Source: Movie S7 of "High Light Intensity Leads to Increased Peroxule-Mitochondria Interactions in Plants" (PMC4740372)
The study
The authors expose Arabidopsis thaliana seedlings to short periods of high light, a treatment used to cause oxidative stress, and film peroxisomes, mitochondria, chloroplasts and the endoplasmic reticulum (ER) by confocal microscopy.

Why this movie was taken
It lets all four organelles be watched together in one place. It shows part of a cell (a hypocotyl cell, according to the matching figure) of a triple transgenic plant, not carrying the any1 mutation used elsewhere in the study, after 4 min of high light (treatment given as 850 ± 50 µmol per square metre per second). Red: RFP in the ER lumen. Green: GFP in mitochondria. Yellow: YFP in peroxisomes, which is picked up in both the green and red channels. Blue: chlorophyll autofluorescence of chloroplasts (false colour). Single panel, 63 frames; scale bar 5 µm. The frame interval is not stated and no clock is printed. There is no view before the light treatment.

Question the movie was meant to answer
After high light, how are peroxisomes, mitochondria, chloroplasts and the ER arranged relative to one another, and how does this change over time?

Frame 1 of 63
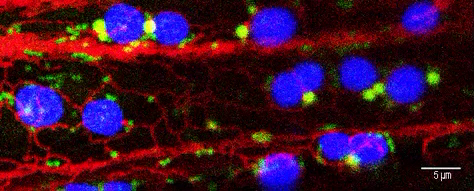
This hypocotyl cell keeps its organelles in a thin layer of cytoplasm, normally squeezed between the wall and a large vacuole. There, ER tubules form a polygonal net and gather into thick strands. In other work, such strands follow actin bundles along which myosins drive streaming. Chloroplasts, peroxisomes and mitochondria share photorespiration: glycolate leaves the chloroplast, the peroxisome oxidises it, releasing H2O2 that catalase removes, and the mitochondrion processes the resulting glycine. High light can increase this traffic and oxidative load, so the movie asks which organelles stay together and which keep moving.

After 4 min of high light, the ER still has both forms, with broad lengthwise strands and a fine net whose tubules curve around chloroplasts. Many peroxisomes, round and roughly 1–2 µm across, sit against chloroplasts, one lodged between two neighbours, while a few lie free along the lower strand. Mitochondria remain separate dots and short rods; several align with the thick ER strand and others lie beside chloroplasts, so they are not evidently swollen or clumped. Without a pre-treatment view, this pairing cannot be credited to light, and adjacency in one frame does not prove attachment. Shared movement or persistent contact will be the better test.

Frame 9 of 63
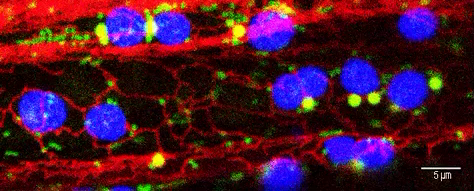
The cell now shows two populations of peroxisomes: some held at chloroplasts and some carried by streaming. The peroxisome wedged between paired chloroplasts keeps its place, as do its neighbour and several others. The two in the central row separate and slide about 2 µm along one chloroplast's underside without leaving it, suggesting a contact that holds yet can shift. By contrast, a single free peroxisome enters the view along the lower ER strand at frame 5 and runs about 20 µm in four frame intervals, covering 7–8 µm in each of the first two, then slows almost to a stop near a tubule junction. Such stop-and-go travel fits myosin-driven movement on actin, so high light has not halted transport.

Mitochondria keep regrouping beside the upper strand, with brief ring-like profiles that could be curved mitochondria or small clusters. The ER strand there shifts across a chloroplast, while the tubules around the two left-hand chloroplasts largely keep their layout. The central net looks clearer, probably because the whole field jumps about 0.6 µm and refocuses between frames 4 and 5.

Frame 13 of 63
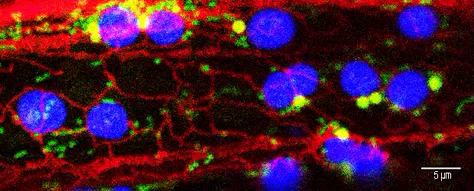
Streaming now tests the chloroplast contacts. The lower central chloroplast pair and the upper pair each move about 1 µm the same way, and each carries along its peroxisome. A mitochondrion and an ER tubule at the edge of the central pair travel too. Because other chloroplasts barely move, this is not stage drift, and such shared movement makes physical association likelier than chance proximity, though confinement by common ER or actin could do the same.

A broad ER bulge with many mitochondria withdraws from the third upper chloroplast and passes to the upper pair, leaving thin tubules, yet the peroxisome beside the third chloroplast stays.

Meanwhile the same free peroxisome restarts and runs a further 24 µm or so in the same direction along the lower strand, unevenly at about 4–9 µm per frame, reaching the lower chloroplast pair where ER gathers. Whether it is captured or merely passing is open. The two sliding peroxisomes draw together again, confirming a mobile contact.

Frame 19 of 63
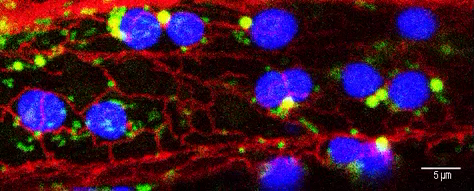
The shared motion now separates more clearly into independent groups. The upper chloroplast pair travels nearly 3 µm in small steps, then pauses, carrying both its wedged peroxisome and the cluster on its trailing side. Meanwhile the central pair drifts about 1 µm the opposite way with its peroxisome. Nearby ER retracts from the upper pair yet those peroxisomes stay, so a thick ER wrapping is not needed to hold them; thin tubules or actin might still do so.

The lower pair partly settles whether contact means capture. A second peroxisome appears there, perhaps from another focal plane. One then stays at the far chloroplast while the other leaves along the ER strand, covering about 8 µm in one frame interval. Which was the earlier traveller is unclear.

The two sliding peroxisomes edge into the gap between their chloroplasts. Where the upper ER bulge thins into tubules, free peroxisomes and mitochondria keep moving, while the net around the left-hand chloroplasts stays largely fixed.

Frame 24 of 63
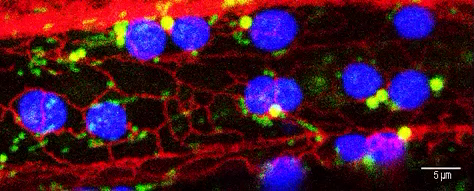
Free peroxisomes gather into a brief crowd and disperse, while those at chloroplasts persist. Where the upper ER strand thins into tubules, away from any chloroplast, arriving peroxisomes form a tight clump, then a chain of about seven or eight round bodies. One frame later most have gone, leaving two that draw together, with mitochondria nearby. Because the clump resolves into separate bodies, it looks like a transport jam, probably where actin tracks meet, rather than fusion. Individuals cannot be tracked, and some may have changed focal plane.

The central chloroplast pair moves nearly 2 µm, then recoils slightly, with its peroxisome and the ER tubule between the chloroplasts following. The upper pair advances nearly 1 µm the other way, keeping its wedged peroxisome as broad ER returns beside it. At the lower pair, a peroxisome slides about 2 µm around the chloroplast toward the ER strand yet remains touching: contact is mobile, and may be yielding to pull along the strand. The left-hand net largely holds its layout.

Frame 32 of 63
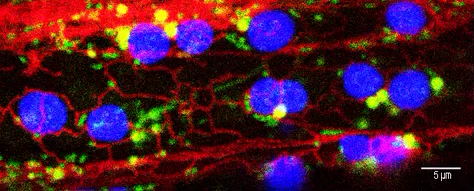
Transport shifts back toward the chloroplasts. The two peroxisomes left from the earlier jam separate by about 2 µm and then leave along the upper strand, so they had not fused. Near the central pair, a loose mixed group of mitochondria and peroxisomes gathers, crosses the ER net and, in a late fast step of roughly 6 µm, arrives beside the left-hand chloroplast. Travelling together suggests shared actin tracks or cytoplasmic flow, though individuals cannot be matched and focal entry is possible. A second mixed group collects along the lower left strand.

Established contacts outlast this traffic. The peroxisomes of the central, upper and right-hand pairs stay, and another joins the upper wedge. The lower-pair peroxisome slides back around its chloroplast, against my earlier idea that it was yielding to the strand.

Where the clump dispersed, ER widens at a junction into a small sheet with concave edges, while a nearby blunt tubule tip hardly moves, perhaps anchored. This remodelling needs no chloroplast nearby.

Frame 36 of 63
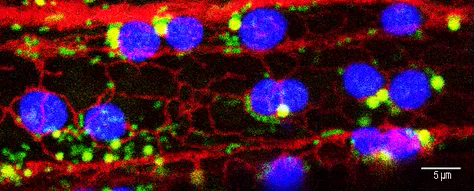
The ER builds a new link between the upper strand and the net around the far-left chloroplast. The small sheet extends about 2–3 µm to reach that net within one frame, broadens where it lands, then thins to a single tubule. Its landing suggests fusion, though overlap cannot be excluded. What is probably one mitochondrion sits on the bridge, then draws back toward the strand, so the two may share an actin track. The blunt tubule tip still holds its place as its base is remodelled, which strengthens the case for an anchor.

The mixed group's arrival at the neighbouring chloroplast was mostly passage, not capture. It swings beneath the chloroplast, then disperses into separate peroxisomes and mitochondria near the lower strand, a couple still touching chloroplasts.

Established contacts again survive movement. Late in the interval the upper pair and third chloroplast shift about 1 µm one way while the lower pair shifts slightly farther the other, each with its peroxisomes.

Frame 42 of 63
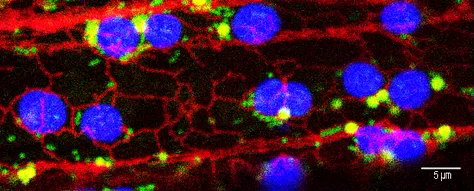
The lower chloroplast pair both loses and gains a peroxisome neighbour. Its far-side peroxisome keeps pace at first, then pulls away along the ER strand until a gap of nearly 2 µm opens, with mitochondria partly filling it. This revives the idea I dropped at frame 32: lasting contact can yield, probably to pull along actin, although a thin tether could remain unseen. A dimmer peroxisome in the notch between the two chloroplasts instead stays with them, as it has through all their earlier shifts. On the near side, probably one free peroxisome accelerates along the strand, covers roughly 15 µm in one frame interval, then slows and reaches the pair's edge. Capture is unproven.

The upper pair moves nearly 3 µm the opposite way and keeps both its wedged and its leading peroxisomes. ER tubules remain linked beneath it and reshape as it passes, while a thin body lengthens along its underside, either a mitochondrion overlying ER or a peroxisome extension.

The mixed group near the left-hand chloroplasts has largely cleared, confirming passage. One mitochondrion stays fixed on an ER tubule near there, so some are held while others stream.

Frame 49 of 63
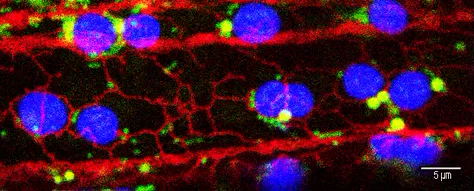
Arrival at a chloroplast is again not the same as capture. The peroxisome that had just reached the lower pair slows to roughly 1 µm per frame and slides across it while the pair stands still, then shifts about 2 µm in uneven steps as the pair moves the same distance the same way. It ends across the ER strand from the pair, below the right-hand pair's peroxisomes, so it may be riding the strand's actin. The earlier far-side peroxisome keeps going and leaves the view, confirming its separation.

The upper pair travels another 3 µm with its leading and wedged peroxisomes, while a mitochondrion just beneath stays put, so chloroplasts do not drag every neighbour. The thin underside body extends onto an ER tubule, then draws back; its mostly GFP signal now favours mitochondria.

Against the central chloroplast pair, a small ER polygon shrinks and closes as one side disappears and its corners merge. The blunt tip and junction mitochondrion hardly move, suggesting local anchors.

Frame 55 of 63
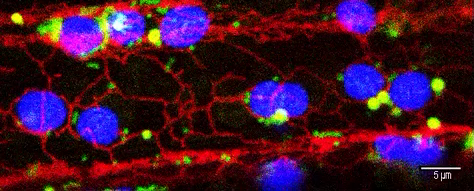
Streaming now gives the strongest test of peroxisome–chloroplast association so far. The third upper chloroplast advances nearly 3 µm, pauses, then covers about 6–7 µm in one frame interval, and its leading peroxisome stays against it throughout. The next chloroplast behind it on the upper strand moves about 4 µm the same way, so the flow is shared. Most mitochondria around the leading peroxisome scatter by the end, so the peroxisome's association outlasts theirs. A tether is likely, although a chloroplast could also push a body lying ahead of it. The upper pair moves almost 2 µm the same way with its peroxisomes, and the upper ER strand splits into finer tubules, probably as streaming redistributes membrane.

The peroxisome near the lower pair instead creeps about 5 µm along the strand while the pair barely moves, confirming that it was not captured.

Mitochondria and a peroxisome briefly pass beside the central pair. Probably the same peroxisome then crosses the net and slows near the left-hand chloroplast. The central pair keeps its own peroxisome, and the ER tubule reaching it broadens. The blunt tip still holds.

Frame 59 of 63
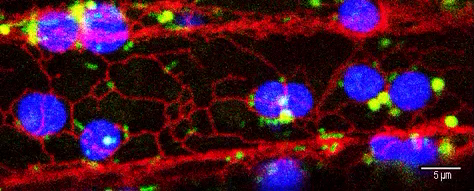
The third upper chloroplast slows and catches up with the upper pair, covering about 10 µm in all: about half in one frame interval, then steps of 1–3 µm. It slides over or under the pair's trailing chloroplast until the two overlap; their merged outline is stacking, not fusion. Its leading peroxisome keeps its place on the way, crosses the other chloroplast and reaches the wedge, where it can no longer be told apart. Two mitochondria follow at the rear edge. Bodies behind cannot be pushed, so shared flow, actin or tethers must carry them, and mitochondria can also stay with moving chloroplasts.

The left-hand chloroplast, nearly still since the last note's start, shifts almost 2 µm toward the lower strand. The peroxisome that crossed the net touches it only after the shift begins, so does not start it, then probably slides across its face. At the lower pair, one peroxisome creeps about 2 µm farther away while another approaches from the opposite side, so exchange continues.

Beneath this traffic, the large ER polygon keeps its layout. A rod-shaped mitochondrion swivels with one end held at an ER tubule, consistent with a point contact.

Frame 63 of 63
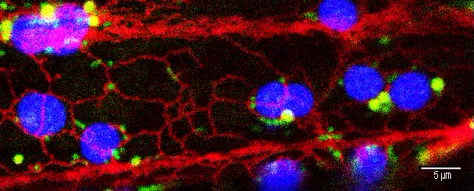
The system ends with streaming and lasting contacts side by side. The peroxisome on the left-hand chloroplast leaves it in a step of about 6 µm, then slows near the lower strand, so its contact was a passing one. A second peroxisome, probably from the face of the central pair, crosses the net and slows near the same chloroplast, suggesting a shared actin route. The central and right-hand pairs keep their peroxisomes.

The stacked upper chloroplasts move 3–5 µm and overlap further, carrying leading and wedge peroxisomes. Others draw up to the rear edge, where pushing cannot explain their movement; shared streaming still could.

The lower pair abruptly shows one chloroplast profile; the other probably turned beneath it or left focus, so its far-side peroxisome's fate is unclear. The ER net largely persists while the lower strand forks.

Across the movie, peroxisome–chloroplast contacts range from persistent to brief. Without a pre-light view, none can be credited to high light.

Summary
In this hypocotyl cell, organelles share a thin layer of cytoplasm where the ER forms thick strands and a finer polygonal net. Streaming, probably driven by myosins on actin, moves bodies along the strands in stop-and-go runs; some chloroplasts and nearby net tubules stay nearly still. Times are frame numbers, because the interval is unknown.

At frame 1 many peroxisomes already touched chloroplasts while others were free. Between frames 5 and 13 one free peroxisome ran about 44 µm in one direction along the lower strand, pausing at frame 9. From frames 13 to 19 chloroplast pairs moved independently, carrying their peroxisomes. Around frame 24 free peroxisomes crowded together, then dispersed without fusing. A mixed group of mitochondria and peroxisomes passed the left-hand chloroplasts at frames 32–36, while an ER sheet extended and linked with the net. By frame 42 a peroxisome contact at the lower pair, made around frames 16–17, had broken. From frames 49 to 63 the third upper chloroplast travelled and stacked against the upper pair, with its peroxisome alongside at first, while the central net largely kept its layout.

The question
The movie answers partly. After high light, many peroxisomes sit against chloroplasts, often between two, and several contacts last from frame 1 to 63. Peroxisomes move with their chloroplasts (frames 13, 19, 49, 55, 59), supporting association, although shared streaming or confinement could contribute. Other contacts slide, break or are passing (24, 42, 49, 63). Mitochondria gather at chloroplasts and along ER strands but exchange more readily, with some exceptions. ER tubules border chloroplasts and remodel around them (36, 49). The movie cannot show whether light caused any of this, since it lacks a pre-light view, and it does not prove tethering. In the same study's low-light movie most peroxisomes lie free of chloroplasts, whereas another high-light movie keeps three on one chloroplast; these are different cells, so the comparison only suggests a light effect. In mesophyll, high light did increase peroxisome–chloroplast interactions (PMC9632854).

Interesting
First, a mitochondrion keeps its place at an ER junction near the left-hand chloroplasts in every frame, within about 0.4 µm once the early jump of the whole field is past, while others stream past. It may mark an anchored ER site, perhaps at the plasma membrane, where plant ER attachments are known to persist (PMC5853952). I am confident of its persistence, but not of the anchor. Imaging it with an ER–plasma membrane contact marker, then depolymerising actin, would test this.

Second, an ER tubule lies across the far-left chloroplast at the same place in every frame. This could be a stable ER–chloroplast contact, perhaps for lipid exchange, or simple overlap; my confidence is moderate. Z-stacks, electron microscopy or optical tweezers could distinguish these.

Third, peroxisome contacts differ in stability: the central pair keeps its peroxisome throughout, while the lower pair loses its far-side one by frame 42 yet keeps a dimmer one in its notch until that fades, probably out of focus, around frame 48. Tether strength or local actin pull may differ. The difference is clear, the cause speculative. In other work, peroxisomes beside chloroplasts were harder to pull away with optical tweezers (PMC4809892); doing this with and without actin inhibitors, before and after light, would test it.

